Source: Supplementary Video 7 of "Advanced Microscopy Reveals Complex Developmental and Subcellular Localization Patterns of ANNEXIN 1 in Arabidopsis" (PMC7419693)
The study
The authors made Arabidopsis thaliana plants carrying annexin 1 (ANN1, a calcium-dependent phospholipid-binding protein) fused to GFP under its own promoter (proANN1::ANN1:GFP). They use several kinds of light microscopy to follow the protein in organs, tissues and single cells of seedlings.

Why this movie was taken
It gives a high-resolution live view inside an elongating trichoblast, a root epidermal cell of the type that forms root hairs. No treatment is described for it. There is one panel and one fluorophore, ANN1-GFP, imaged by lattice light-sheet microscopy. The colours appear to be an intensity scale (dark purple low, yellow high), though no key is given. According to the methods, each frame is a deconvolved maximum intensity projection of 161 slices 0.25 µm apart, one stack every 4.4 s for 272 time points. The printed clock runs from 00:00 to 20:00 min. Scale bar 10 µm. Parts of more than one cell are in view; the frames do not label which is the trichoblast, or the root's direction.

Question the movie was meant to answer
Where is ANN1-GFP inside an elongating trichoblast, and does its distribution change over time?

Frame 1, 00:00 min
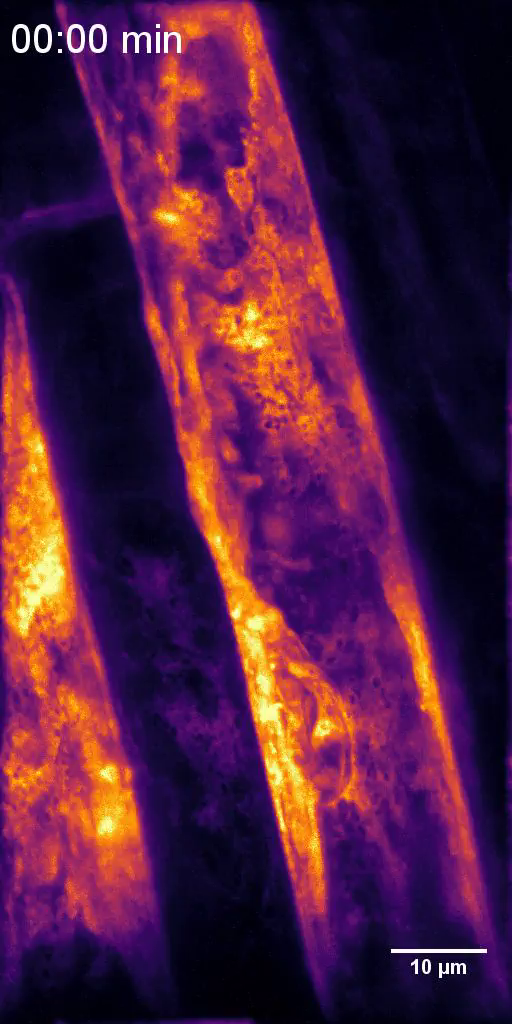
The system is the root epidermis, where an elongating cell grows mainly by enlarging its vacuole while a thin cytoplasmic layer lines the wall. In such cells, actin and myosin normally keep this layer streaming, carrying organelles and wall material. ANN1 is a soluble protein that can bind acidic phospholipids when calcium rises, so it could sit in the cytosol, on membranes, or move between them. With no treatment given, the movie asks where ANN1-GFP lies and how it redistributes during ordinary growth.

At the start, ANN1-GFP fills uneven cytoplasm in the large central cell: it is concentrated along the side walls and in a thick pocket on one flank, and thins where the vacuole probably occupies most of the depth. Small dark holes pepper the bright cytoplasm, probably organelles that exclude the protein. The flank pocket bulges inward with curved strands and a dark, rounded interior; it may be cytoplasm wrapped around the nucleus or folds of vacuolar membrane, which ANN1-GFP alone cannot distinguish. The edge signal cannot separate plasma membrane from cortical cytosol, because the projection stacks both.

A dim cell lies between two bright ones. This fits alternating hair and non-hair files with different ANN1 levels, making the bright cells probable trichoblasts, though that is a guess.

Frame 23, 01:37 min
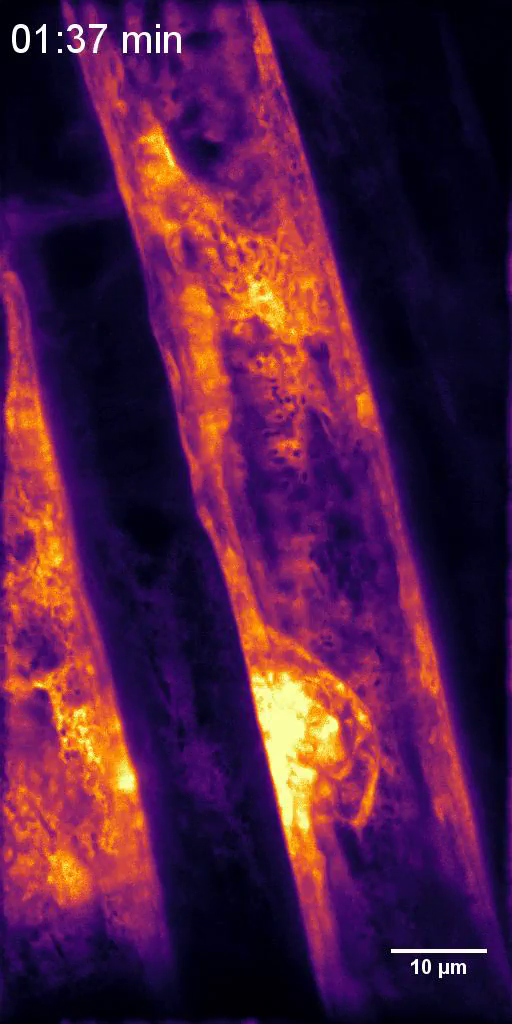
The cytoplasm is being redistributed within tens of seconds, and ANN1-GFP goes with it, probably carried by actin-myosin streaming. That is far too fast for new protein synthesis to explain. In the upper half of the central cell, a dense ANN1-rich mass gathers, shifts several micrometres along the cell by 00:48, then breaks up by 01:06. Small dark, partly elongated organelles stud it throughout, so it looks like a volume of cytosol rather than a labelled membrane.

The flank pocket, in contrast, begins to fill at about 00:48, is intensely bright by 01:06 and stays so, while its curved strands persist and bow farther inward. The pocket probably traps or receives streaming cytoplasm. Local ANN1 enrichment by calcium-dependent binding is also possible, but needs a calcium or second cytosolic marker to test. A small organelle-rich patch in mid-cell stays nearly in place, so not all the cytoplasm moves together. The neighbouring bright cell also reshuffles its patches, without a comparable lasting accumulation.

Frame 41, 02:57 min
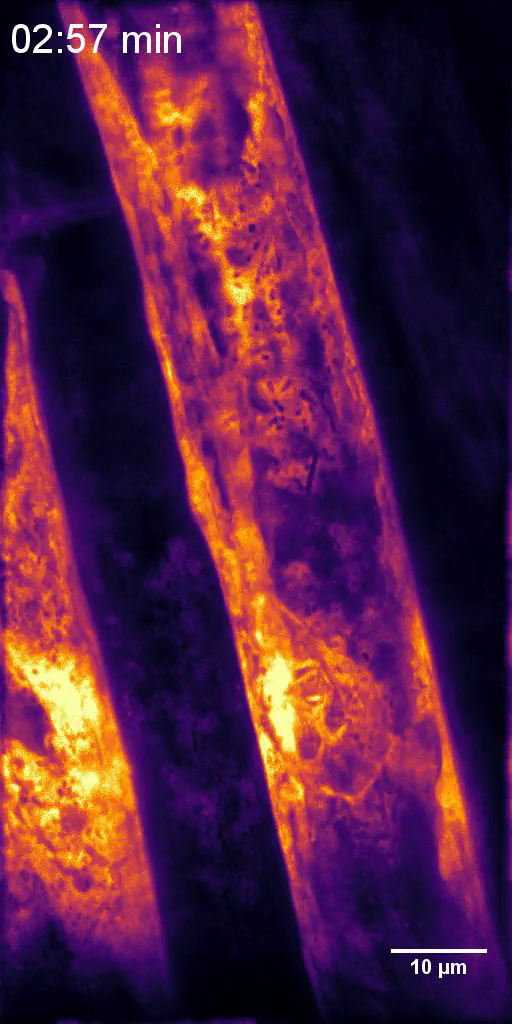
The flank pocket is releasing the ANN1-rich cytoplasm it had held, so it is a temporary store rather than a permanent trap. It stays packed until about 02:10, then empties over roughly the next 45 s to a narrow bright strip along the wall. Bleaching cannot explain this, because the neighbouring bright cell gains signal over the same period. As the pocket clears, its curved strands give way to a rounded mesh around several dark compartments. This fits cytoplasm threaded between vacuolar lobes, although a nucleus could still lie within. The mesh also creeps about 3 µm toward the upper cell, far more slowly than the cytoplasm around it. By 02:57 cytoplasm also thickens along the opposite side wall, but a direct transfer is not shown.

Farther up the cell, the organelle-studded mass splits into two patches and then draws into an uneven strand, probably by streaming. The dark rods there could be mitochondria or ER bodies.

The neighbouring cell now builds its own dense accumulation, unlike earlier, so such pooling is not unique to the central cell.

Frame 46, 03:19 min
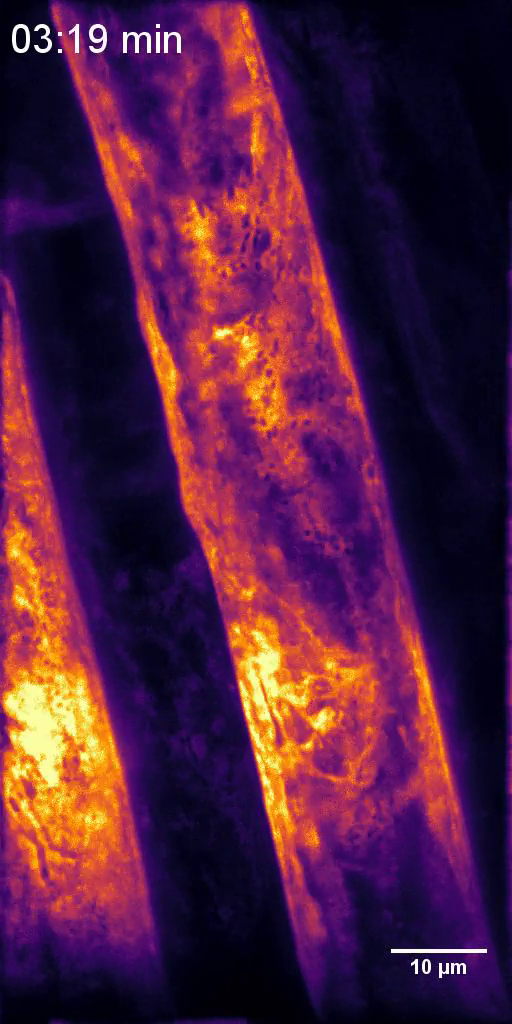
ANN1-rich cytoplasm keeps streaming, and the flank pocket switches from draining to refilling. Its bright wall strip narrows until about 03:06, then broadens again by 03:19, while the strands around its dark compartments brighten and rearrange from a rounded mesh into splayed strands. The pocket probably exchanges cytoplasm continuously, so the earlier emptying looks like a partial swing. The thickening on the opposite side wall thins by 03:06 without an obvious path into the pocket.

In the upper cell, the uneven strand falls apart within seconds: one node peaks at 03:01 and disperses by 03:06, just as a parallel strand nearer the side wall brightens, then fades. New patches form among dark, partly rod-shaped organelles. Rerouting along actin bundles would fit, though actin is unlabelled; brief calcium-driven ANN1 binding could add to it.

In the neighbouring cell, ANN1-rich cytoplasm closes over a dark gap by about 03:10. That gap was probably a vacuolar lobe or large organelle that shifted or became hidden in the projection.

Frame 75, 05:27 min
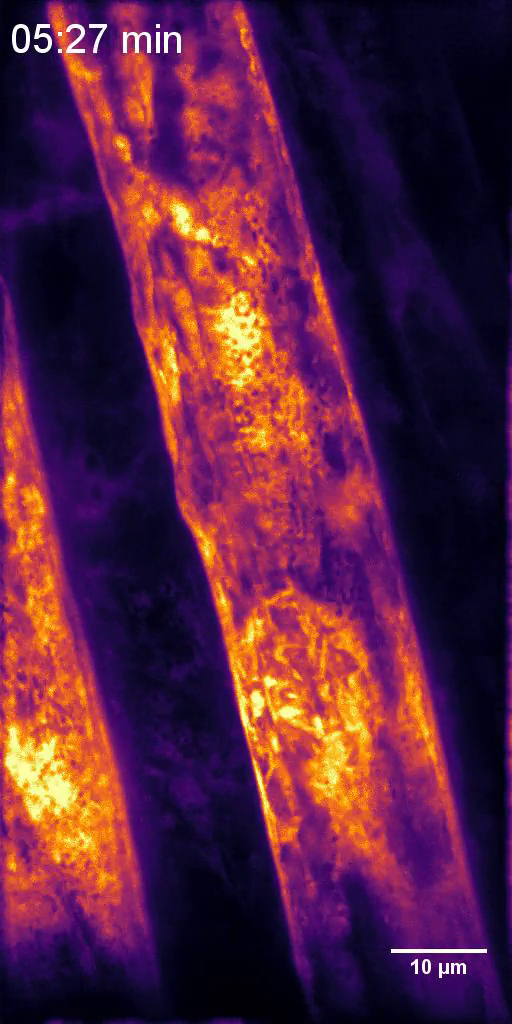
Streaming now pools ANN1-rich cytoplasm into larger masses, each lasting under a minute or so. In the upper cell, a patch gathers at 03:41 and by 04:03 forms a dense bridge across the cell, with a concave edge and arms reaching toward both side walls. That shape suggests cytoplasm draped between vacuolar lobes. It compacts toward one side wall by 04:25, trails a chain of patches along the cell at 04:43, and has dispersed by 05:05. A new pool farther along at 05:27 is studded with dark round organelles, so bulk cytosol still fits better than a labelled membrane; its continuity with the earlier mass is unproven.

The flank pocket refills strongly along its wall at 03:41, then the wall signal narrows as ANN1 spreads inward into a broad, dome-edged meshwork. The meshwork moves as one body: its strands shift together toward the upper cell, carrying its upper edge about 4 µm that way by 04:30, where it stops. At a few µm per minute this is much slower than streaming, as expected for a large body such as a nucleus in a basket of cytoplasm, though folded vacuole is not excluded. The neighbouring cell's pool shrinks but persists, without matching the central cell's timing, so each cell probably streams independently.

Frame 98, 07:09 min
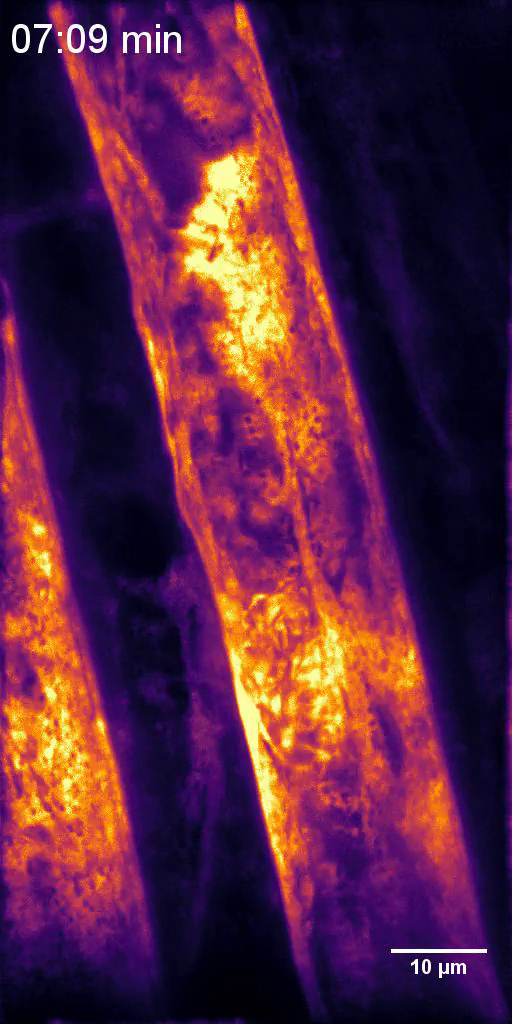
Streaming now builds the upper cell's longest-lasting ANN1-rich pool so far, so pools are not limited to the minute or so I gave them earlier. Separate patches join by 06:03 into a strand along the cell. It thickens unevenly, then by 06:51 widens into a mass ending in a sharp concave edge, probably against a vacuolar lobe. By 07:09 the mass has pushed past that edge, and its outline is ragged. Dark organelles stud it throughout, which again favours dense cytosol. Narrow streams on the side away from the flank pocket run toward the upper cell at about 0.6 µm/s until about 05:54, and others follow, so cytoplasm from the lower cell probably helps fill the pool; calcium-driven binding could add signal.

The flank pocket peaks at 05:45 and drains by 06:20, as ANN1 thickens along the adjacent wall. Its coiled mesh then rebrightens in roughly the same place, so cytoplasm passes through a body that has come to rest after its earlier shift, perhaps a nucleus in a cytoplasmic basket. By 07:09 a thin strand joins it to mid-cell; flow in nearby tracks runs toward the upper cell.

The neighbouring cell's pool disperses by 06:03 and partly re-forms by 06:51, on its own schedule.

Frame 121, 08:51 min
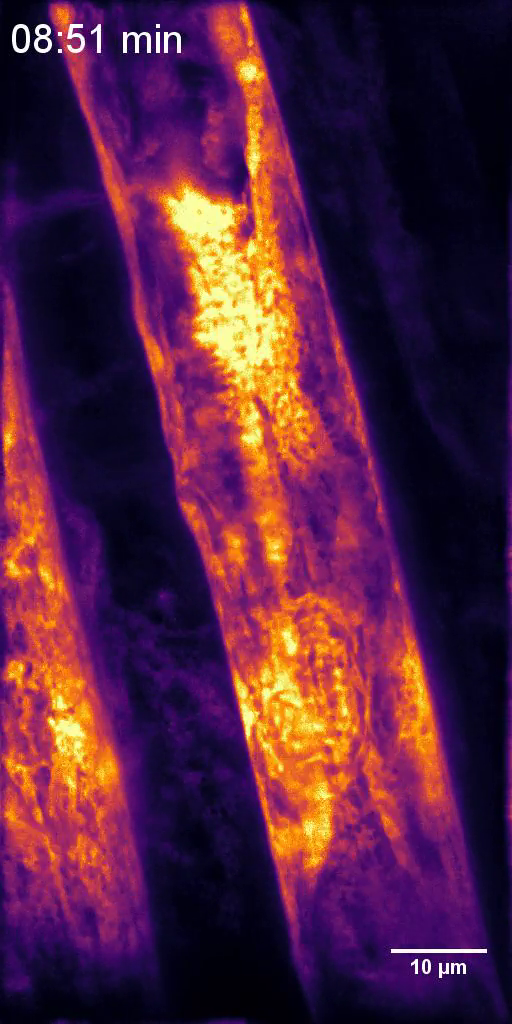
The upper cell takes its ANN1-rich pool apart and rebuilds it in nearly the same place, suggesting a favoured site where streams converge. The pool shrinks to a small node by 07:27 and feeds into, or is replaced by, a strand along the cell by 07:45. From 07:58 to 08:16, fine parallel tracks run lengthwise with dark organelles lined up between them, as expected if actin bundles guide streaming, though actin is unlabelled. The two sides of the cell now carry cytoplasm in opposite directions: packets travel down the flank wall, away from the upper cell, at about 0.8 µm/s from 07:36 to 08:25, while streams on the other side run toward the upper cell. That looks like one circulation. The pool thickens to a dense mass by 08:51, again ending against a concave edge, probably the same vacuolar lobe.

In the flank pocket, the wall strip peaks at 07:27 and fades by 08:16 while the mesh brightens. By 08:51 the mesh is a rounded, coiled whorl with a tongue extending along the cell, still close to where it came to rest, so it keeps its identity as cytoplasm passes through. A patchy strand now nearly links the two pools.

The dim cell also shows a faint, shifting strand network, so it probably streams too, with less ANN1.

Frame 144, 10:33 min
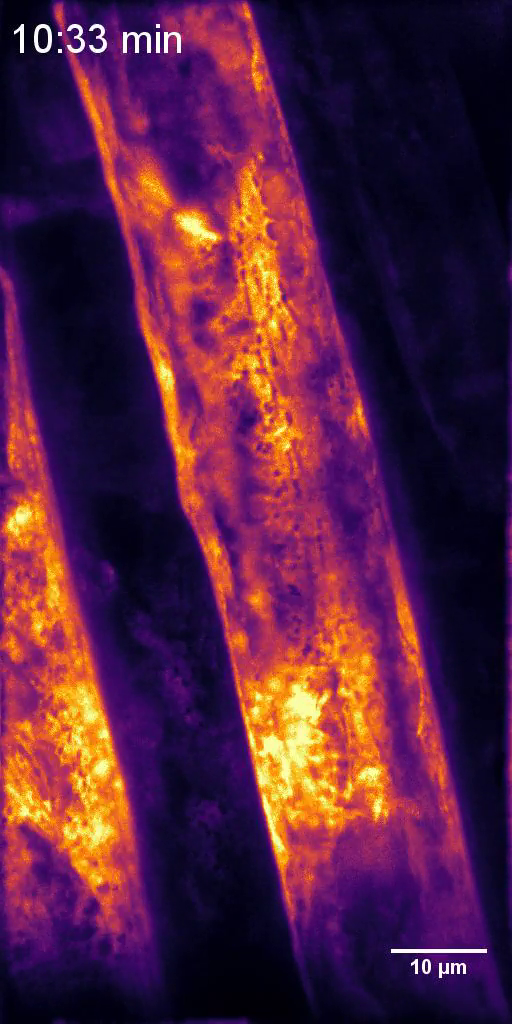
ANN1-rich cytoplasm briefly joins the two pools, then withdraws from between them. By 09:09 the patchy strand has widened into a continuous bridge from the upper pool to the flank pocket, and by 09:27 mid-cell has dimmed while both pools are dense. On the flank side, streaks move toward the pocket as the bridge clears, while streams on the other side run toward the upper cell, so the bridge probably drains mainly into the pocket within a wider circulation. A dark oval with an ANN1-lined rim appears beside the bridge at 09:09 and is gone by 09:27, probably a vacuolar lobe reshaped as cytoplasm moved past. Dark organelles remain visible in a lengthwise lane after the bridge dims, so a thin organelle-bearing layer probably persists there.

The upper pool then shrinks, through a node with an arm to the side wall at 10:15, to a slender organelle-studded strand.

The flank pocket stays loaded, but it is now moving away from the upper cell. Its whorl is lost or hidden by 09:27, and by 10:15 the curved strands are back with their upper edge several µm farther down, about 7 µm by 10:33. So the meshwork is a mobile body, not an anchored one, travelling in the same direction as the flank-side flow but far more slowly. The neighbouring cell builds a pool of its own by 10:33.

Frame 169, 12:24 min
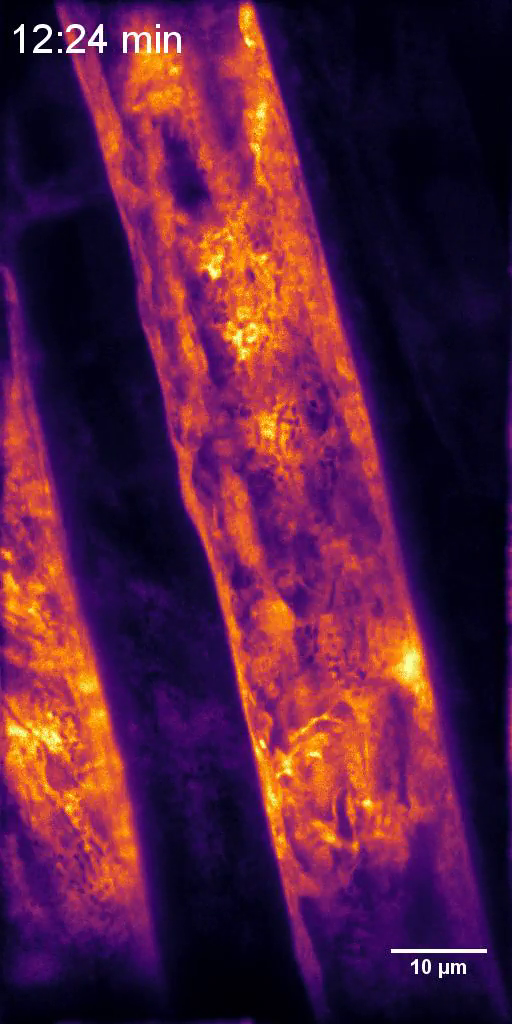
The central cell rebuilds its upper pool, then spreads that ANN1-rich cytoplasm more evenly. By 10:51 the slender strand has thickened into a dense column, with an arm to the side wall that outlines a concave edge, probably the vacuolar lobe seen before. The densest part lies farther from that edge by 11:08. By 11:48 the pool has split in two, and by 12:06 it has largely dispersed. Meanwhile ANN1 rises along the opposite wall and beyond the lobe, whose dark area narrows to a slot. These local gains favour redistribution over bleaching or degradation, though added calcium-dependent binding remains possible.

The flank pocket drains to reveal its curved strands, which have moved roughly another 8 µm away from the upper cell by 12:24, leaving thinner cytoplasm with dark organelles behind them. The meshwork therefore continues its slow migration even as cytoplasm loads and leaves it. A compact node at its inner edge peaks at 11:08 to 11:17, is gone by 11:31, then re-forms at 11:57 and fades again by 12:10, so packets reload this spot within half a minute. At 12:06 a strand reaches the opposite wall, where a bright patch stands by 12:24, suggesting a crossing route without proving flow.

The neighbouring cell's pool peaks around 11:31 and disperses by 12:06.

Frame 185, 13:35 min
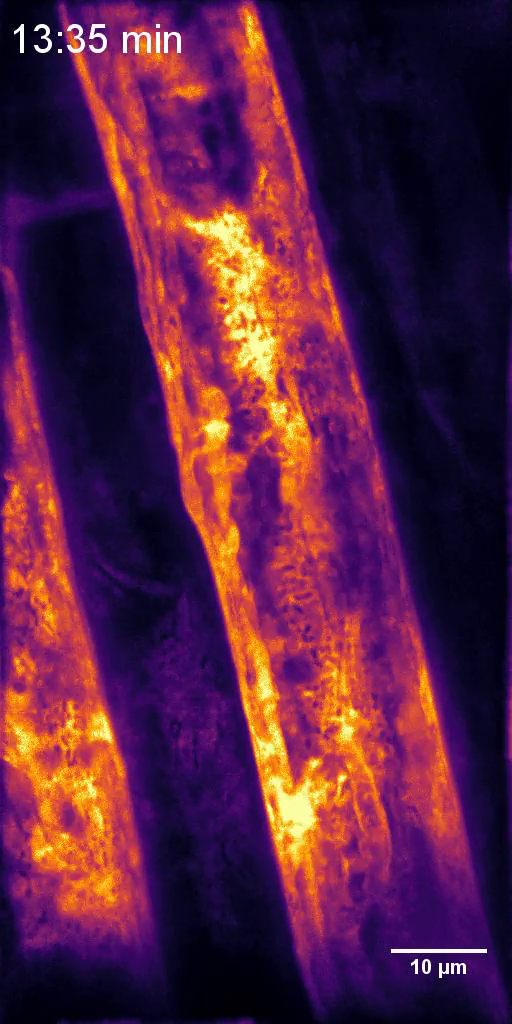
The central cell gathers its dispersed cytoplasm back into both pools at once, so they are not simply trading ANN1 between them. At 12:37 an oblique strand from the opposite side wall meets the favoured upper site. By 12:59 patches have merged into an organelle-studded column with an arm to the flank-side wall, and by 13:35 it is very dense, ending again beside the dark vacuolar lobe. Meanwhile cytoplasm thins beyond that lobe and along mid-cell's opposite side, the likely sources, although calcium-dependent binding could still add signal.

The flank pocket fills from a wall node at 12:37, and its curved strands loosen into longer ones as the node enlarges. The meshwork edges a further 3 to 4 µm away from the upper cell, and an organelle-studded lane now occupies the space it has left. The opposite-wall patch spreads along its wall and fades. Between 13:21 and 13:35, ANN1 brightens abruptly along the flank wall and in a parallel central stream lined with elongated dark organelles, linking the pools again by at least one route. The tracks in the upper cell's interior still run mainly toward the lobe, while direction along the flank wall is mixed.

The neighbouring cell concentrates its cytoplasm by 13:12, then spreads it around dark compartments.

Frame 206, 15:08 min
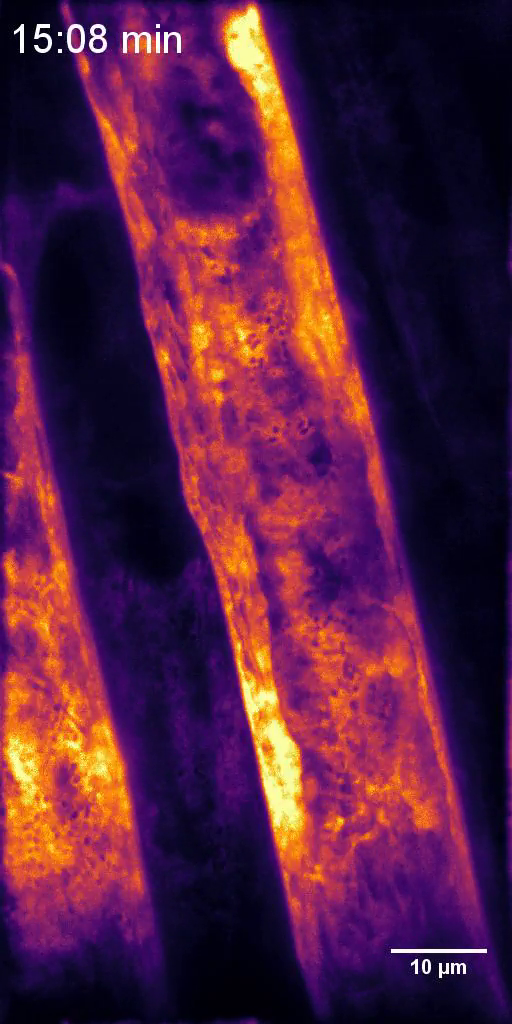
The central cell dismantles its upper pool and sends at least part of that ANN1-rich cytoplasm around the dark, probably vacuolar lobe, which now looks less like a barrier than an obstacle that streams pass in thin channels. The pool packs against the lobe by 14:06, narrows into an oblique strand on its flank side by 14:19, and is breaking into beads there by 14:37. ANN1 then arches across the lobe's far end, and a broad stream advances along the opposite wall, away from the upper cell, between 14:54 and 15:08, at roughly 1 µm/s, plausible for actin-myosin streaming. A circuit around the lobe would fit, but the far wall was already brightening by 13:52, so another source, or calcium-dependent binding, remains possible.

A separate organelle-studded remnant travels away from the lobe and disperses by 15:08. The flank wall fills with a long ANN1-rich strip that then shortens into a dome-edged mass. The looped strands fade as the meshwork they belong to moves about 4 µm farther from the upper cell, into the dimmer end of the field. The neighbouring cell rebuilds a pool.

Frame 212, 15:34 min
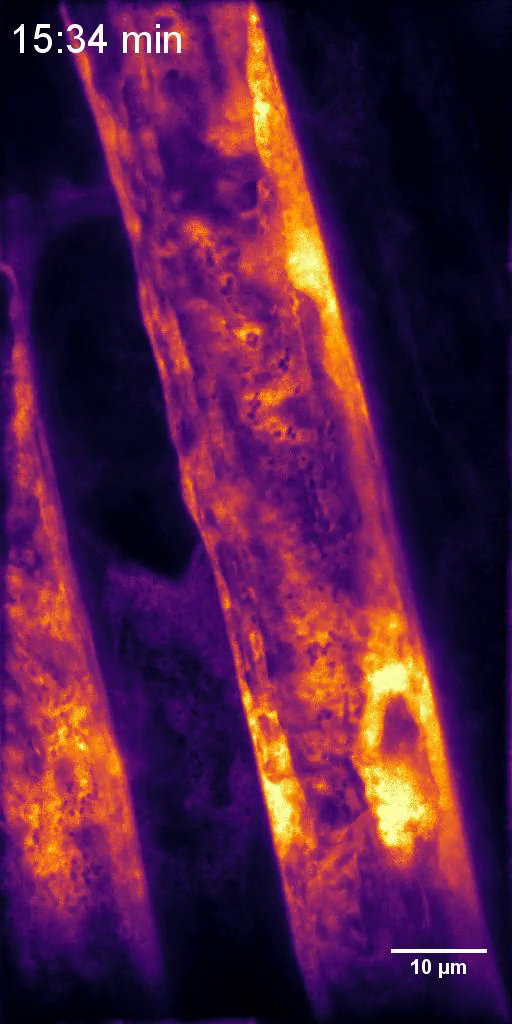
The central cell loads a new ANN1-rich pool against the wall opposite the flank pocket, within about 20 s, so heavy pooling is not confined to the two favoured sites. A wall node and a separate patch farther along appear by 15:17. Both thicken, and by 15:25 cytoplasm surrounds dark ovals that change shape within seconds, more like vacuolar lobes than a nucleus. An arch closes over their upper end at 15:30, leaving one dark core in a very bright ring by 15:34.

The stream along this wall probably feeds the arch. It runs on past mid-cell, where ANN1 signal has been weak throughout and hides it, and its leading part reaches the arch at about 1 µm/s as the arch closes, with the brightest packet still in the upper cell. The lane beside this wall, which had carried cytoplasm toward the upper cell, now runs the other way, so the streaming here has reversed. The farther patch lies ahead of the stream and may have another source, perhaps the shrinking flank pool, or calcium-dependent binding.

Cytoplasm also encroaches on the upper lobe, blurring its edge, while organelle-studded patches beside it thin. The neighbouring cell's pool disperses.

